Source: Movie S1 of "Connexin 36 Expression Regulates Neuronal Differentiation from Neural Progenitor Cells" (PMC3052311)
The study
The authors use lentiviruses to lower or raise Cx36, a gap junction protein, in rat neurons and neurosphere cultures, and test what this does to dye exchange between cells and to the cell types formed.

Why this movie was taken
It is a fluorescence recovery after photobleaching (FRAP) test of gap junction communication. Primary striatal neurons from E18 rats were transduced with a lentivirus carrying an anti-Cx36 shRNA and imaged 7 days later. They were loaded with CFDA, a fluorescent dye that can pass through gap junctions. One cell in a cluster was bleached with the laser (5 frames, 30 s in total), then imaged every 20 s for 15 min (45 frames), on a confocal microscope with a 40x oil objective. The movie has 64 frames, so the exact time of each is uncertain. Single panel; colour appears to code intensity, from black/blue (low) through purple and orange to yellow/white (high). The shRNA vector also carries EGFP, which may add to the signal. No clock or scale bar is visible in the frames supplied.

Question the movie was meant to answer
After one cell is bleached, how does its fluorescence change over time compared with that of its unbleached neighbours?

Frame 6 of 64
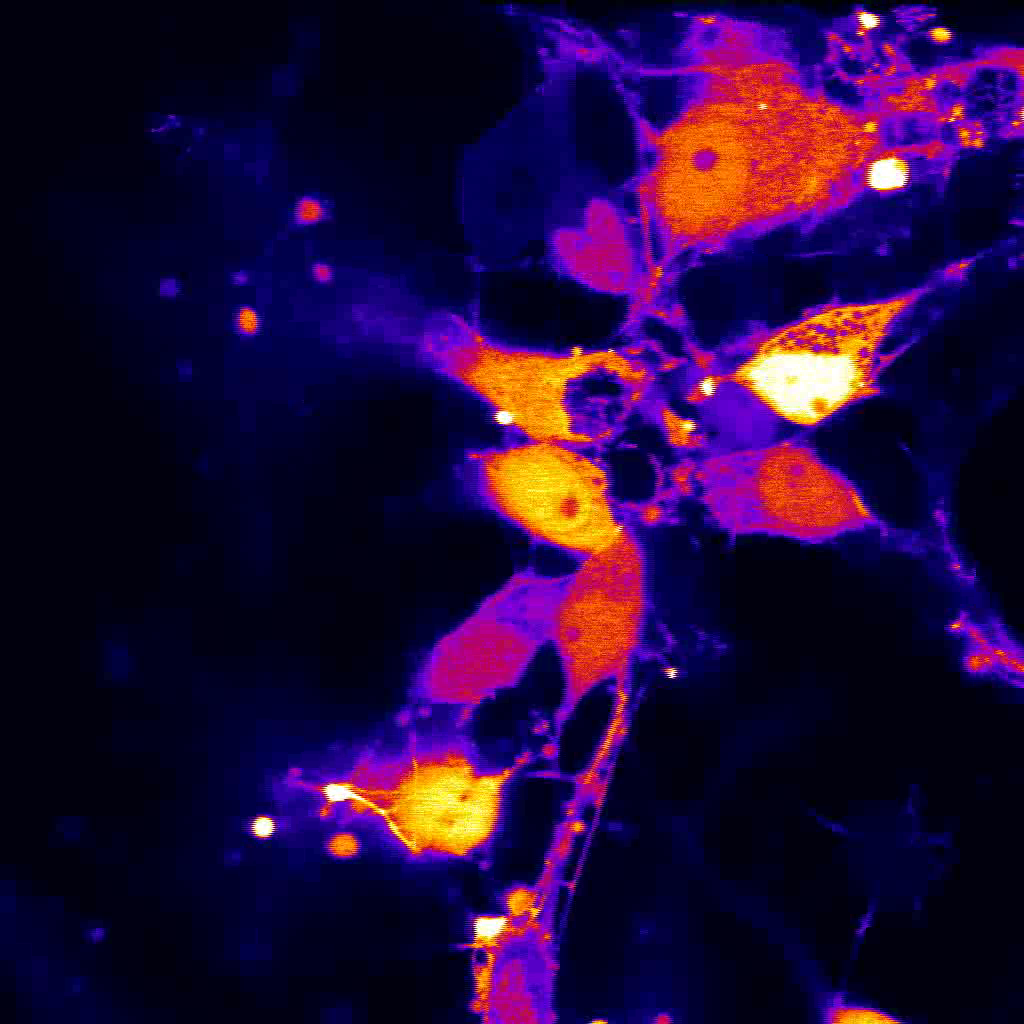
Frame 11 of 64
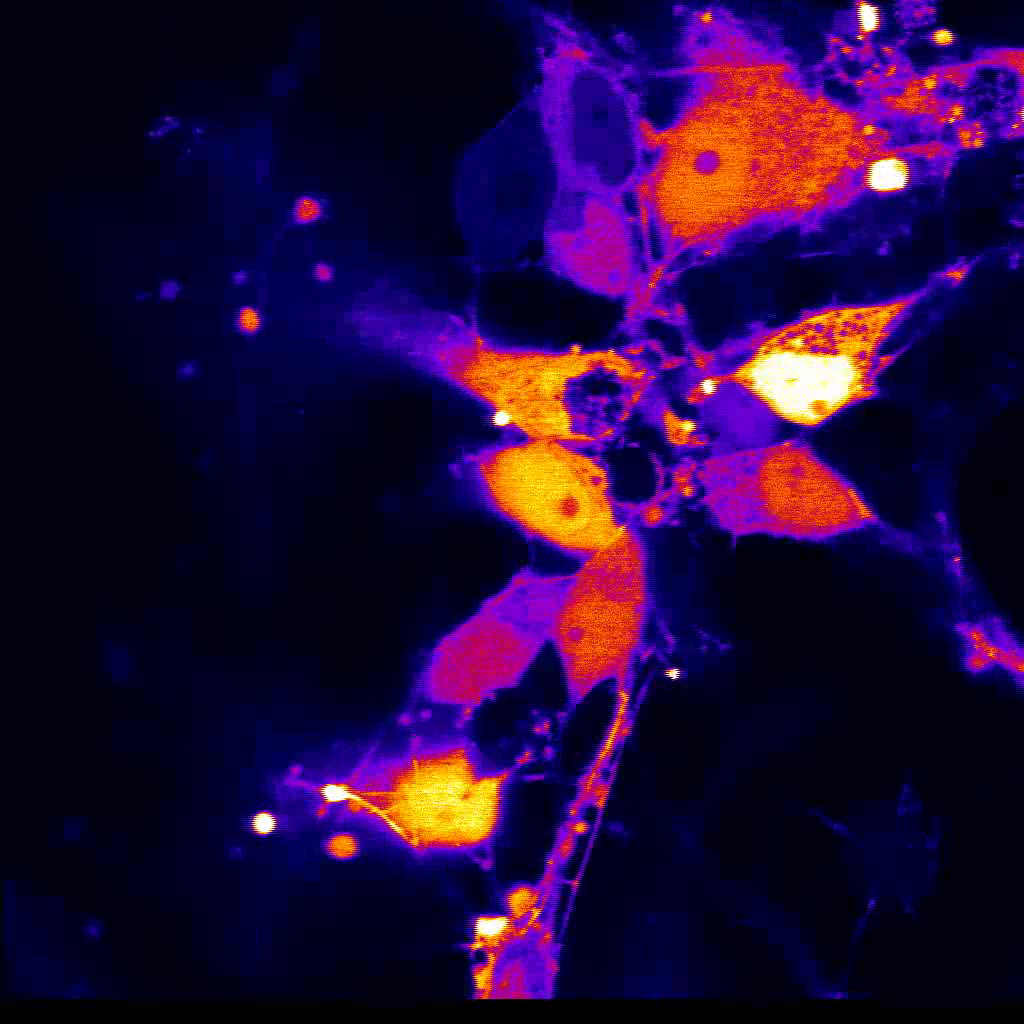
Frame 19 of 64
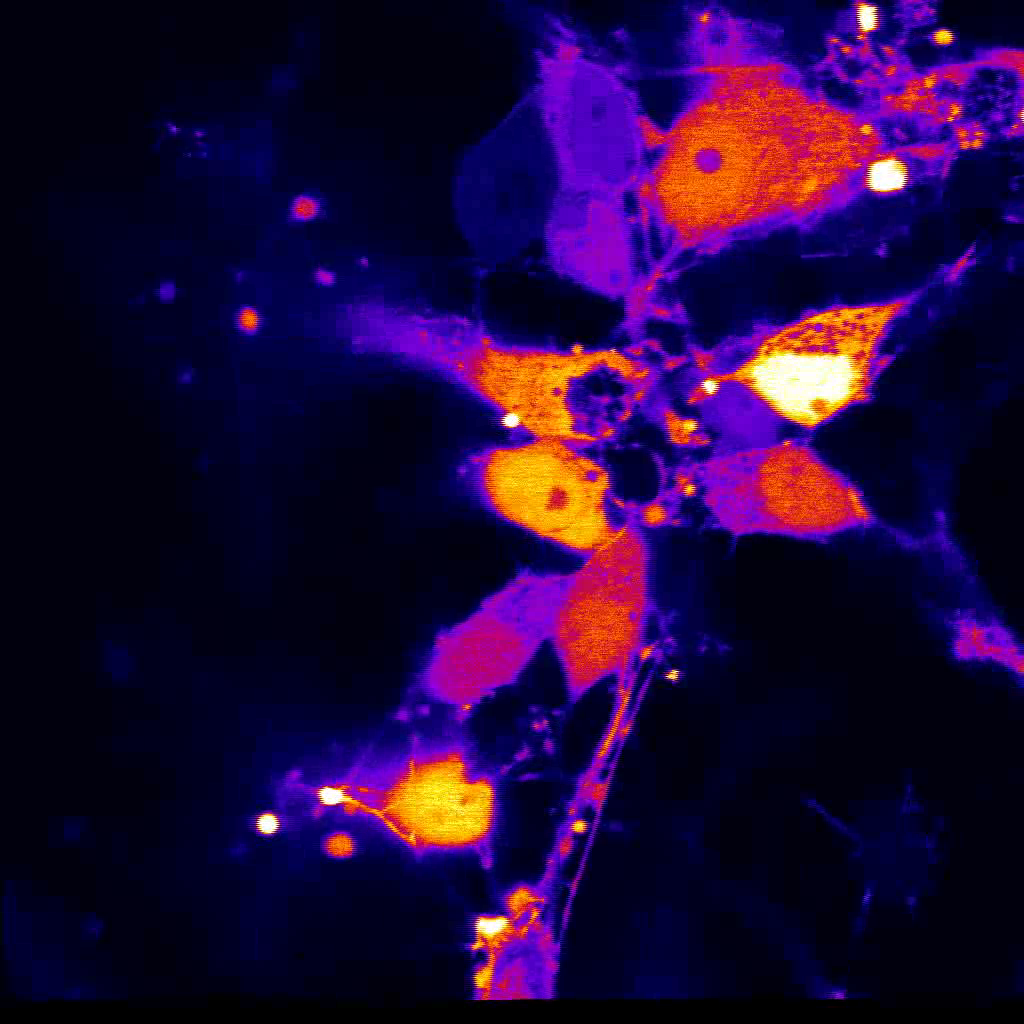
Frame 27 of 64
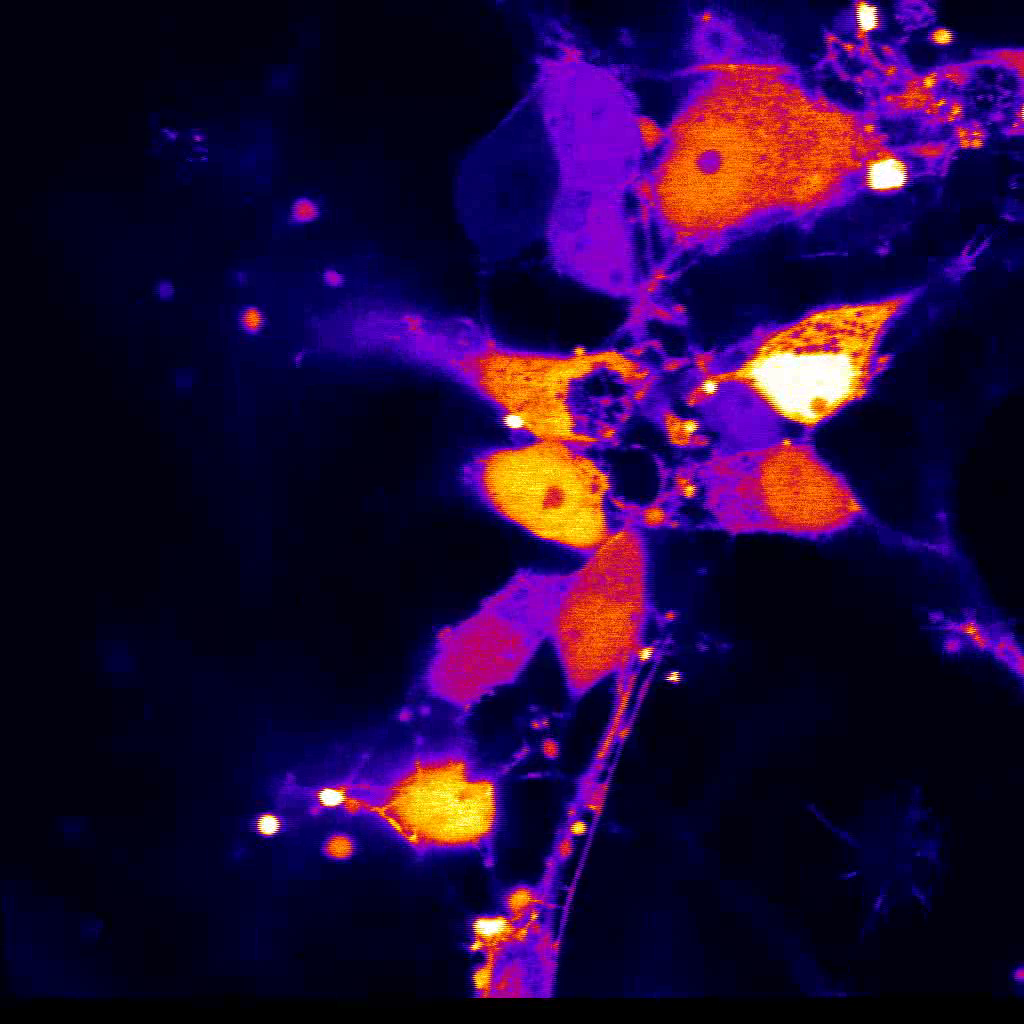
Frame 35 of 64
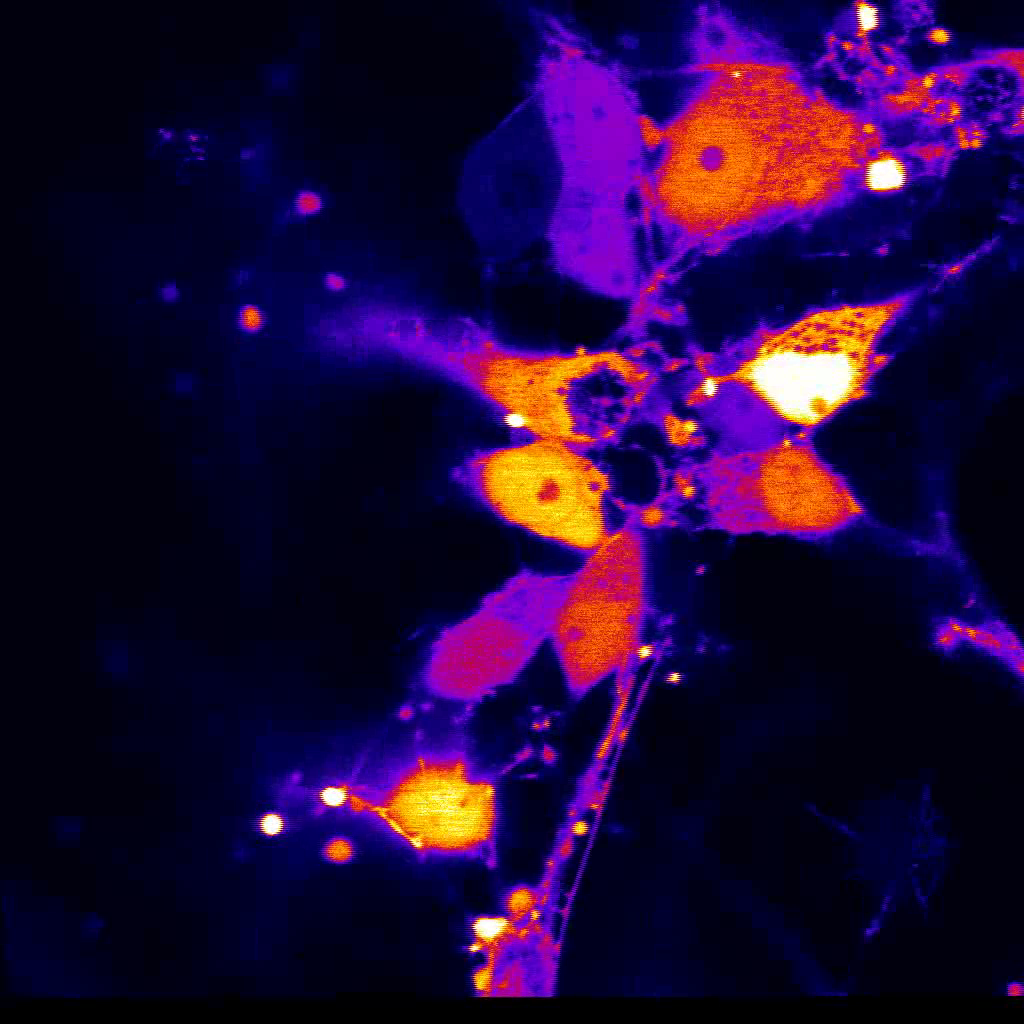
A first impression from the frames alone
The bleached nucleus refills minutes after its cytoplasm, then overtakes it. Cytoplasm returns within a frame or so of the bleach. The nucleus stays a dark oval, matches the cytoplasm only around frames 22-24, and then becomes the brighter compartment and stays so. A dye small enough for gap junctions should cross nuclear pores in seconds, so the slow carrier is probably EGFP or dye bound to protein. If so, much of the late 'recovery' is internal sorting that does not report coupling. A nuclear barrier or binding of the dye in the nucleus is the less ordinary alternative.

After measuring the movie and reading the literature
Bleached nucleus refills minutes after its cytoplasm
In one bleached neuron the nucleus refilled with fluorescence minutes after the cytoplasm, while the nucleus of one touching cell slowly emptied, so much of the glow in these two cells probably belongs to something larger than the gap-junction dye, perhaps the vector's own green protein, though that was not tested.

Not tested, and not testable here: the identity of the slow carrier. The paper has no EGFP-only or dye-only neuron, no second colour, and its other movie recovers too little to separate nucleus from cytoplasm.

What is seen is firm but small: one refilling nucleus and one emptying nucleus, in one field. When the bright top neuron is bleached, its cytoplasm rises from 19 to 34 units in one frame and changes little after frame 12. Its nucleus starts at 5, passes the cytoplasm at frames 22-24 and ends about 1.3 times brighter. It was already at least 1.2 times brighter before bleaching, so this is a return, not a reversal.

The touching lower cell shows the mirror image. Its cytoplasm fell from 88 to 21, but its nucleus stayed a bright, sharp-edged, heart-shaped island that faded over minutes, with the nuclear/cytoplasmic ratio going from 3.7 to about 1.2. Refocusing cannot fill one nucleus and empty its neighbour, and a permanent nuclear trap would not empty. Instantaneous exchange fits about nine times worse than slow exchange in both cells; time constants are about 13 and 20 frames and survive correction for imaging loss. Filling is nearly even from rim to centre, so the envelope is the likely bottleneck.

Free fluorescein-sized dye should cross quickly; EGFP takes up to five minutes in COS-7 cells, and both vectors express it. I infer EGFP at 68%, with protein-bound dye next. Against it: the two rates differ, one published GFP permeability predicts much faster exchange, and a dim third cell has a nucleus darker than its cytoplasm. The fast-dye share in the top cell is about 0.17-0.34 depending on where free dye is assumed to sit (bounds 0.22-0.43); the fit failed in the lower cell.

For coupling, the lesson is limited. The nucleus supplies 73% of the top cell's in-plane gain after frame 7, yet its cytoplasm does not drain and the two-cell total rises from 599 to about 870. Supply from elsewhere is needed: out-of-plane cytoplasm, neurites or neighbours. The bleach also hit three cells, and the left one never recovered.

The paper's FRAP text and Discussion mention none of this. Figure 2A shows the dark, then filled, nucleus without comment, and labels this field Control, whereas the movie legend calls it shRNA. Slow EGFP exchange is textbook; what remains new is its probable presence in one gap-junction FRAP example.

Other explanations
1. Dye bound to protein: same kinetics. Methods name plain 5-(6)-carboxyfluorescein diacetate, which should not couple to protein (established knowledge). About 14%; not excluded.
2. Small free dye held back by an unusual or laser-damaged envelope: the spared lower nucleus is as slow or slower, and small dyes normally pass easily. About 8%; a CFDA-only cell is needed.
3. Binding inside the nucleus: a permanent trap is rejected because the lower nucleus empties; slow reversible binding remains. About 5%.
4. Focus or thickness: a refocus would not fill one nucleus and empty the one touching it; drift below 3 px, nucleoli remain visible, reference N/C nearly flat. About 3%. No z-stack exists.
5. Display saturation or compression: affects only the top cell's pre-bleach values, so its pre-bleach level is underestimated; post-bleach values are mid-scale and smooth. About 2%.
6. Imaging bleach of the lower nucleus: references lose about 4% on average, against 36% there (79 to 50.5). Rejected.

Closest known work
Nearest: PMC2843706 (opened, keyword passages): EGFP returns to a bleached COS-7 nucleus within 5 min by passive diffusion. Same: minutes-scale exchange, with import and export both measured. Differs: one known label, cell line, no gap-junction assay.
PMC5780497 (opened): FLIP model of GFP crossing the nuclear membrane; fluorescein-cysteine hardly hindered, larger probes strongly hindered. Same principle, but its GFP permeability is faster than seen here.
PMC5388937 (opened): review; EGFP slowed about 100-fold at the nuclear envelope.
PMC5358335 (opened): gap-FRAP with calcein in MEFs; no nuclear lag in the passages read.
PMC3819673 (opened): mentions gap-FRAP timing only.
PMC12867411 (opened): nuclei often end brighter than cytosol for passive cargo, consistent with final N/C above 1.
PMC4375889 (opened): passive GFP equilibration depends on importin-beta; a reason why rates vary between cells.
LEFT AS NEW: only that this slow exchange is visible inside a published gap-junction FRAP readout, in one field. Searches 14, 20 and 25 found no paper stating that confound; closed literature was not searched.

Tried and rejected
First background patch lay on a stained process (about 30 instead of 2); integrated values from a check were discarded and redone in a check.
Two-carrier fit to the lower cell gave a meaningless fast share (0.98) and was not used.
My earlier bound of about 23% fast carrier assumed free dye is nuclear-enriched; with N/C 0.7 the bound is 43%, so the claim was widened.
A nuclear lag in Movie S2's neighbour (nucleus 0.72 to 0.83, cytoplasm 0.66 to 0.91 by frames 16-20) was not counted: regions and bleach geometry unclear, and other cytoplasm there behaved differently, 0.81 to 0.91.
Shared cytoplasm between the two cells: not supported; about two-fold different before bleaching, with a step remaining at frame 64.
Recovery as purely internal sorting within the plane: rejected, the in-plane total rises.
Second unbleached reference cell: unusable because it moved.

